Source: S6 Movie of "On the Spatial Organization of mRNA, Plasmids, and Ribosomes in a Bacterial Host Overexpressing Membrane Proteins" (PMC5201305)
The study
The authors use single-cell fluorescence imaging to follow mRNA, plasmids, ribosomes and growth in the bacterium Lactococcus lactis while it is made to overproduce its own or foreign membrane proteins.

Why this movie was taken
It is one of several time-lapses of live cells (strain LG010) expressing mRNA for PS1Δ9, a human membrane protein (presenilin 1 lacking exon 9). The mRNA carries 12 MS2 binding sites, which are bound by the phage coat protein MS2 fused to GFP. Both the mRNA and MS2-GFP are made from nisin-inducible promoters; unbound MS2-GFP also fluoresces. Cells were induced with nisin in liquid culture, then moved to an agarose pad with growth medium but no nisin. Left: fluorescence (MS2-GFP, shown in grey). Right: the same field, apparently phase contrast, with a printed clock running from 0 to 352 min over 45 frames (about 8 min apart). Scale bar 2 µm.

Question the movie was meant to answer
After the inducer is removed, where is the labelled mRNA in the cell, does its distribution change with time, and what do cell growth, shape and division do meanwhile?

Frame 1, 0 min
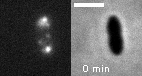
This *Lactococcus lactis* cell carries a two-part reporter: nisin switches on both the PS1Δ9 transcript, with its 12 MS2 sites, and the MS2-GFP that binds them. Several coat proteins on one mRNA make a bright spot, whereas unbound MS2-GFP should spread as haze. In bacteria generally, ribosomes translate transcripts as they are made, and membrane-protein mRNAs can be drawn to the membrane as the nascent chain enters the Sec translocon. Large mRNA–ribosome complexes also tend to be excluded from the compact nucleoid. With nisin now absent, the movie asks where the existing mRNA stays, and whether the cell, burdened by a foreign membrane protein, can still grow and divide.

At the start, the MS2-GFP is concentrated toward both poles: a compact focus at one end, and a focus within a broader patch at the other. Only faint spots lie between, so the labelled mRNA is probably held outside a central nucleoid, though DNA is not shown. Each bright focus probably holds many transcripts, but aggregated MS2-GFP could look similar. The cell is a rod about 2.7 µm long and 0.9 µm wide, long for this normally ovoid species. Its faint waist near mid-cell hints at an early or stalled division site, but no separation is evident.

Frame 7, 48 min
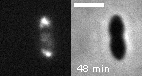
The cell is growing and dividing despite its membrane-protein load. It lengthens from about 2.7 to 3.1 µm in 48 min, slow for *L. lactis*, which in rich medium can double in roughly an hour. The mid-cell waist deepens progressively, which favours an active division site over a stalled one. Presumably an FtsZ-guided machinery is building septal wall there, but the daughters have not visibly separated.

The MS2-GFP foci keep to the two poles and move apart as the cell elongates, so the labelled complexes are not spreading through the cytoplasm. Each changes shape, from compact to broader or lobed, suggesting local rearrangement within the polar zone. Exclusion by the nucleoid could keep them there, as could membrane attachment or aggregation. Between the poles, faint spots shift from frame to frame, and by 48 min this region looks more hazy, perhaps small mRNA complexes or free MS2-GFP. The dimming at 24 min is defocus, not mRNA loss.

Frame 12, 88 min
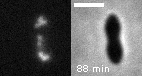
The polar MS2-GFP clusters are loosening, and part of the labelled pool now lies along one flank of the cell. From 56 min the weak mid-cell haze gives way to spots near one side. By 80 min these form a streak from the waist into one future daughter, linked to its polar cluster; by 88 min the link is weaker. Meanwhile both polar peaks dim and broaden, one becoming lobed and the other crescent-shaped. The edge position fits complexes squeezed between nucleoid and membrane, or held at the membrane during translation, but neither partner is labelled. Redistribution, mRNA decay, dilution and photobleaching could all contribute to the dimming. Bacterial mRNAs usually last only minutes, so continued clustering suggests residual induction, transcripts stabilised by bound coat protein, or MS2-GFP aggregates.

The cell still grows slowly, from about 3.1 to 3.4 µm, while its waist narrows gradually. This supports ongoing septation, though the daughters remain joined.

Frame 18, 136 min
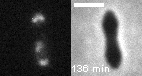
The cell is elongating mainly through its middle and still not dividing. It lengthens from about 3.4 to 3.9 µm, while the two end lobes keep nearly the same width and the waist stretches into a neck that narrows only from about 0.8 to 0.7 µm. In *L. lactis*, wall is built at mid-cell, first along the side and then inward as a septum, with an unusually strict elongation phase before constriction (PMC5965867). The long neck looks like that elongation phase prolonged: sidewall synthesis probably continues while septal closure lags, perhaps because of the membrane-protein load. The paler cell at 136 min is one frame with a brighter background, so it does not by itself indicate lysis.

The MS2-GFP streak gradually separates from its polar cluster, becoming a distinct flank patch by about 120 min. The patch stays roughly 1 µm from that pole while its gap to the opposite cluster widens, as expected if mid-cell growth carries the complexes apart. A daughter nucleoid could explain the dim space between patch and pole. The other lobe keeps only a polar cluster, crescent-shaped by 136 min, so the labelled complexes are unevenly shared.

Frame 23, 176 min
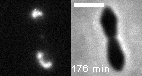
The cell is now constricting, so division looks delayed rather than blocked. It lengthens from about 3.9 to 4.4 µm while the neck sharpens into a narrow waist, from about 0.7 to 0.5 µm wide, most clearly from 152 min and at least twice as fast as before. Wall synthesis has probably shifted from mainly sidewall toward septum, though the daughters remain joined.

The MS2-GFP patch does not stay detached: it first spreads across its lobe, then gathers along one flank and by 176 min forms a continuous arc with the polar cluster. Its gap to the opposite cluster widens by more than the cell lengthens, so growth alone cannot explain its position. The complexes must also move poleward or redistribute, perhaps around a segregating daughter nucleoid. The other lobe's crescent becomes a compact cluster, leaving the waist almost empty.

Both pools brighten, and the cell's total MS2-GFP signal rises by roughly 40%, in both lobes. Compaction or sharper focus would concentrate light without adding to the total. A non-growing PS1Δ9 cell in a companion film keeps fading over the same minutes. New or newly matured MS2-GFP is therefore the likelier cause, made perhaps from transcripts or nisin left in the cell. It does not prove that PS1Δ9 mRNA increased.

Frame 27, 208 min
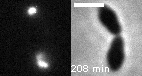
Division is now close to complete, and the two daughters pivot around their junction. The waist narrows from about 0.5 to 0.3 µm or less and turns paler, and between 192 and 208 min the daughters bend from nearly straight to roughly 40°. End-to-end length along the cell barely increases, so wall synthesis probably now goes mostly into the septum and new poles. The bend suggests that the shared wall is thin and flexible, perhaps because hydrolases (AcmA and AcmD help separate *L. lactis* daughters; PMC3738550) have begun to split it. Whether the cytoplasms are already separate cannot be seen.

The labelled complexes gather further at the two old poles, so each daughter gets one pool and the new poles stay almost empty. One daughter's lobed cluster rounds into a single focus. In the other, the flank arm of the arc fades to haze by 192 min as the polar part brightens, then partly reforms. Poleward transfer is likely, though local release of MS2-GFP could contribute. Old-pole compaction fits nucleoid exclusion, but protein aggregates in other bacteria also collect there.

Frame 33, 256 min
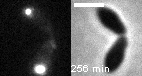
The daughters have resumed lengthening, slowly, each from roughly 2.1–2.3 to 2.3–2.6 µm, while they fold at their junction. The bend grows steadily from some 40° to nearly 70°, yet the old poles stay about 4.3 µm apart. The pair is probably buckling as growth pushes against the agarose at a thin, flexible link. Further hydrolysis of the shared wall would help, but a pale contact persists, so they have not clearly separated.

In the second daughter, the labelled arc gives way to one round old-pole focus between 224 and 240 min, strengthening the case for poleward transfer or coalescence. Its total MS2-GFP signal also rises by at least a third while the cell grows by less than a tenth, so newly made or newly matured MS2-GFP probably joins the focus too. The other daughter keeps its compact focus; its dimming at 248 min is brief and looks like defocus. From 224 min, faint spots come and go toward the new poles, and by 256 min weak haze extends through both cells, with a spot beside the second daughter's new pole. These could be small mRNA complexes or free MS2-GFP, from release or residual synthesis. The new poles are thus no longer almost empty, though most label remains at the old poles.

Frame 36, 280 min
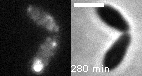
Both daughters are gaining fluorescence, and the first now gives up its polar pool. Its compact old-pole focus breaks up between 256 and 264 min, leaving weak spots in a haze that fills the cell through 280 min. Loss this abrupt is too fast for dilution by growth. MS2-GFP released as its mRNA decays, or complexes dispersing, would explain it better, and the spread through the cell body fits free protein, which the nucleoid should not exclude. This argues against a permanently solid aggregate there, though fluorescence cannot separate free coat protein from single mRNAs.

Release alone does not account for the haze, however. From 256 to 280 min the first daughter's total signal rises by roughly 60% and the second's by at least a third, while each grows only about a tenth. The second daughter keeps its bright old-pole focus, with a lobe toward mid-cell by 280 min, even as its haze strengthens and a spot appears near its new pole. New or maturing MS2-GFP is thus probably being added faster than old complexes bind it; less likely, GFP packed in dense foci may have been dim until freed.

Both cells lengthen by about 0.2 µm and fold from roughly 70° to 85°, still touching. The dark gap in MS2-GFP at the junction suggests, but does not prove, separate cytoplasms.

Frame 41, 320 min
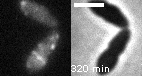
The second daughter now releases its polar pool too, so the daughters differed in timing rather than kind. Its old-pole focus shrinks at 288 min as spots line the cell edge around a dimmer interior, fitting exclusion by a nucleoid or membrane association. A focus is back near that pole at 296 min but gone by 304 min, leaving haze and a patch across the cell that sharpens into a clear band at 320 min. The cell's total MS2-GFP stays level from 288 to 304 min, so the label is redistributed rather than lost, by transcript decay releasing MS2-GFP or by dispersal of complexes. The earlier rise in signal has stopped. In the first daughter, brief foci keep reappearing at different sites, so clustering has not ended.

Growth quickens: the second daughter lengthens from about 2.7 to 3.4 µm, and from 312 min a waist forms near its middle, probably its next division site. The band lies about 0.5 µm to the old-pole side, perhaps at a nucleoid border. Easing of the membrane-protein burden could underlie both changes, though this is a guess. The sisters remain attached, bent about 90°. Haze approaches their junction at 288 min, but from 296 to 312 min it stays about 30% weaker in the first daughter. Freely diffusing MS2-GFP should soon even out such a step, which favours separate cytoplasms.

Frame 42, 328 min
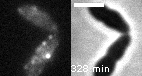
The second daughter's labelled complexes are still rearranging, so the loss of its polar focus did not end clustering. The MS2-GFP band present at 320 min is gone 8 min later, so it was a transient assembly rather than a fixed structure at a nucleoid border. A compact, bright focus now sits at the cell edge beside the new waist. It could be the weaker spot seen earlier on the same flank, moved about 0.3 µm farther from the sister junction and enlarged by band material, or a newly formed cluster. Smaller spots line the opposite flank, again fitting nucleoid exclusion or membrane association. In the first daughter, the old-pole focus weakens to spots in haze, so its clustering remains brief.

The second daughter's waist deepens slightly, from roughly 0.9 to 0.8 µm, supporting a next division site although the sisters remain attached. Its old pole has left the field, so its total growth and any label there can no longer be judged.

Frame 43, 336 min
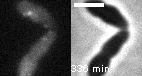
The second daughter's last compact MS2-GFP focus dissolves within 8 min, so this too was short-lived. The focus beside its waist and the spots along the opposite flank give way to nearly even haze, somewhat stronger on the old-pole side. That fits MS2-GFP freed by mRNA decay, or clusters breaking into small complexes; focus leaving the focal plane could contribute, but the spots vanish together. Even filling suits free protein, which a nucleoid should not exclude. The haze runs through the waist without a gap, so no closed septum is apparent there.

The first daughter does the reverse: a new focus appears on its inner flank, about 1 µm from the old pole, perhaps by local re-clustering or residual synthesis. The sisters are therefore out of step.

In the second daughter, the junction-to-waist distance grows from roughly 1.9 to 2.2 µm, indicating continued elongation, while the waist stays near 0.8 µm. The sisters remain attached.

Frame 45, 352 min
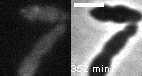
The sisters' shared wall has probably split along the outer side of the fold, leaving a small hinge. The bend opens from about 100° to 105–110° by 344 min, then to roughly 125° in the last 8 min. The first daughter's rounded new pole now overshoots its sister, which touches its side. A tear at a weakened junction could give this last step, but 8-min frames cannot tell a snap from gradual splitting. In high-speed imaging of other *L. lactis* cells the septum was resolved gradually, unlike the millisecond rupture of *Staphylococcus* (PMC4999543), so enzymatic splitting while growth pushes the pair into a tighter fold is at least as likely. The distinct poles strongly favour separate cytoplasms, although the cells still touch.

The first daughter, now almost wholly in view at about 3.3 µm, has a shallow waist, so both sisters probably have new division sites. The second narrows near its new pole too, perhaps from deformation during the fold.

The first daughter's MS2-GFP focus appears near the old pole at 344 min, then only a weak patch lies beside its waist. Both cells end with dimmer, mostly diffuse label, consistent with mRNA decay and dilution, though photobleaching or focus could contribute.

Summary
Nisin-induced *L. lactis* makes PS1Δ9 mRNA whose MS2 sites gather MS2-GFP into bright clusters, while unbound MS2-GFP should spread as haze. At 0 min most label sits near the two poles of one rod-shaped cell. The cell elongates slowly, from about 2.7 to 3.9 µm by 136 min, mainly through its middle, so sidewall growth probably outpaces septation. Meanwhile part of the label spreads along one flank. The waist, which had narrowed only slowly, then constricts faster, and by 208 min two daughters pivot at a thin junction. Their label compacts into round old-pole foci by 256 min, probably in space outside the nucleoid. These foci disperse at different times: by about 264 min in the first daughter and 304 min in the second. Short-lived foci and a band follow, then mostly even haze by 352 min. Total MS2-GFP does not simply drain away: after a slow fall to about 136 min it rises roughly threefold by 288–304 min, mostly before the second focus disperses, then declines. New or maturing MS2-GFP probably adds to the haze alongside release from clusters. Growth quickens over the same late period and new waists form. Further folding by 352 min suggests that the sisters' shared wall is splitting.

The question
The movie answers this partly. Location and change are clear for MS2-GFP: polar clusters (0 min), polar plus flank patches (136 min), compact old-pole foci (256 min), haze with a band and spots (320 min), and diffuse label (352 min). That these clusters are mRNA is only inferred, since free or aggregated MS2-GFP also fluoresces and neither nucleoid nor membrane is marked. The diffuse ending cannot separate mRNA decay, dispersal and extra free MS2-GFP.

Growth and shape are clear: slow elongation, a long neck, delayed constriction, then two folded daughters with waists of their own. With one lineage and no uninduced control, the movie cannot show that the membrane-protein load caused the delay. Other work makes it plausible: raising the envelope-stress regulator CesSR sped growth of PS1Δ9-producing *L. lactis* over threefold (PMC3139573).

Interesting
1. The clusters are reversible. They round up at the old poles, then dissolve within roughly 8–24 min, and brief foci reappear. In a companion PS1Δ9 film, clusters also dissolve into haze and those cells keep dividing; a non-growing companion cell keeps its clusters, which only fade. This suggests dynamic mRNA–protein assemblies rather than permanent solid aggregates. Dynamic polar complexes held by nucleoid exclusion are known for a chaperone and its substrate in *E. coli* (PMC5966378). Confidence is moderate; photobleaching-recovery tests, MS2-GFP without binding sites, and FISH against PS1Δ9 could check it.

2. The second daughter forms a straight band across its width at 320 min, about 0.5 µm from its waist and gone by 328 min. It may be label squeezed between nucleoid and membrane or between separating nucleoids. Confidence is low: a broader patch lies there from 304 min, but the sharp band appears in a single frame. DNA and FtsZ markers with faster imaging would help.

3. Faster growth and rising MS2-GFP go together. The implied doubling time falls from about 4 h before 176 min to about 2 h in the second daughter and 3 h in the first at 280–312 min. The second daughter speeds up from about 256 min, while its focus is still intact, so dispersal is not needed for recovery. Since total signal rises, growth dilution cannot explain the loss of foci. Relief from membrane-protein burden could restore both growth and protein synthesis. Confidence is low from two sisters; a reporter of PS1Δ9 protein across many lineages, with a non-membrane control, would test it.

